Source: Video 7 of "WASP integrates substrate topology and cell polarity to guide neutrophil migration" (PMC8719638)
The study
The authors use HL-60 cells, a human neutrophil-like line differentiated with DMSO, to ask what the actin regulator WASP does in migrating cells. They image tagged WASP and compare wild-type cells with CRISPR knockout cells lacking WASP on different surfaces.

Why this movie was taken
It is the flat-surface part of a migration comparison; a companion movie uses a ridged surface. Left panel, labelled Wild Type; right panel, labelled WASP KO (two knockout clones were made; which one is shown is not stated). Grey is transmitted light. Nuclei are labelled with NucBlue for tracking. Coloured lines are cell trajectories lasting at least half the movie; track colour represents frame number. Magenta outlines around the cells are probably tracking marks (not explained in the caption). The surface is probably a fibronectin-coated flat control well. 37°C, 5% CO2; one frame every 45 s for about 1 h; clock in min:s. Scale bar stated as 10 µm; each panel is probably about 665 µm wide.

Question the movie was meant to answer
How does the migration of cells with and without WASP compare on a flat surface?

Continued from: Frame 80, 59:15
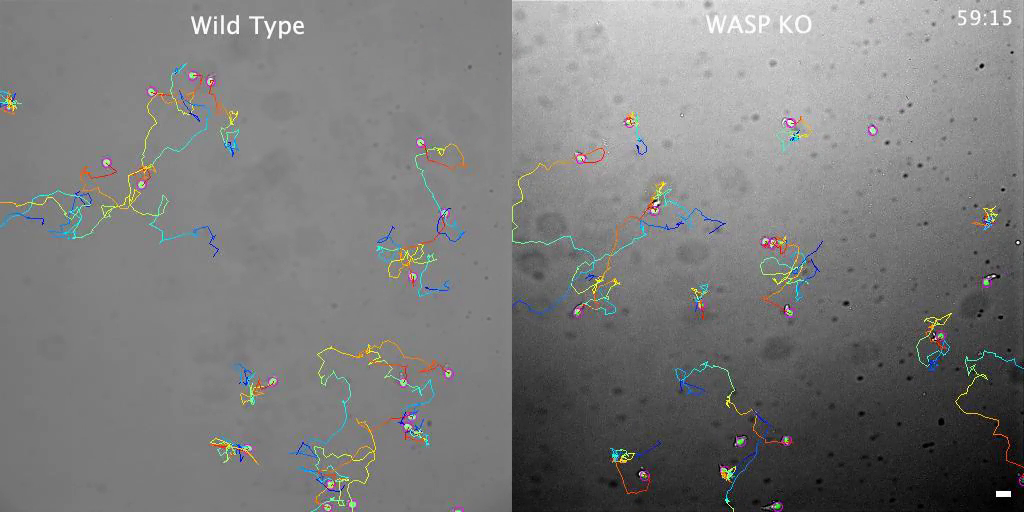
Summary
Neutrophil-like cells crawl by pushing out an actin-rich front and retracting a contractile rear, and they change direction when a new front replaces the old one. With and without WASP, cells crawled on the flat surface from the first 45 s step. By 03:00 both groups were running, pausing and reversing. The farthest-moving cell was wild type by 12:00 and WASP-null by 19:30, so neither genotype held the lead. More knockouts than wild-type cells rested between 12:00 and 19:30, and less strongly between 27:00 and 42:00, but the gap closed by 27:00 and again by 49:30 to 56:15 as long-resting knockouts restarted. At 59:15 both groups had long, winding tracks alongside tightly confined ones. Some knockout cells advanced toward their process, others trailed one, and at 05:15 one had moved back over its apparent tail, so front-rear polarity survives WASP loss and can switch. WAVE-driven Arp2/3 probably builds these fronts, because HL-60 cells lacking WAVE lose polarity on flat surfaces [PMC6805013]. Actin was not imaged, and N-WASP, which blood cells also express [PMC4604493], could contribute. My distances rest on an assumed panel width; taking the drawn bar as 10 µm would halve them all, but would leave cells implausibly small.

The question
On this flat surface, WASP-null cells migrate much like wild-type cells: they polarise, sustain runs, turn, stall and restart over similar distances. The movie clearly shows that WASP is not required for flat-surface crawling, but answers the quantitative comparison only partly. Over about 18 followed tracks per group, 3-minute speed averages 4.8 µm/min with WASP and 4.2 without, cells run for about 44% and 35% of the time, and straightness is 0.41 and 0.43. None of these differences is reliable here, so a modest slowing is possible but unproven. The ridged companion movie, measured the same way, separates the groups clearly: straightness 0.72 against 0.50, and 6.1 against 4.2 µm/min. WASP therefore matters far more on ridges. Single fields, small numbers and one unspecified clone limit both comparisons.

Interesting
1. Rest and running can both last many minutes. The lower-left knockout ran early, stayed confined, then broke away by 51:45, whereas an upper-left wild-type cell and a central-left knockout stayed confined throughout. Knockouts rested more in some intervals, most clearly 12:00 to 19:30, when about 10 of 17 gained less than 15 µm against about 4 of 16 wild-type cells. WASP might shorten rests, or chance may explain one interval among many. Longer tracking of many cells with Rac or Cdc42 reporters, across fibronectin doses and both clones, would test this.

2. Knockout cells seem to show processes more often, some probably slow-retracting tails (03:00, 19:30). WASP loss might alter rear detachment or shape. Confidence is low, because contrast differs between panels. Matched imaging with a membrane label, blind scoring and WASP re-expression would test it.

3. Neighbours sometimes meet, share a route and part, in both groups (wild-type cells at the left and the central knockouts by 42:00). Brief contact guidance or a secreted cue is possible, but chance is a strong alternative. Comparing encounters with randomised tracks, then blocking LTB4 signalling, would test it.

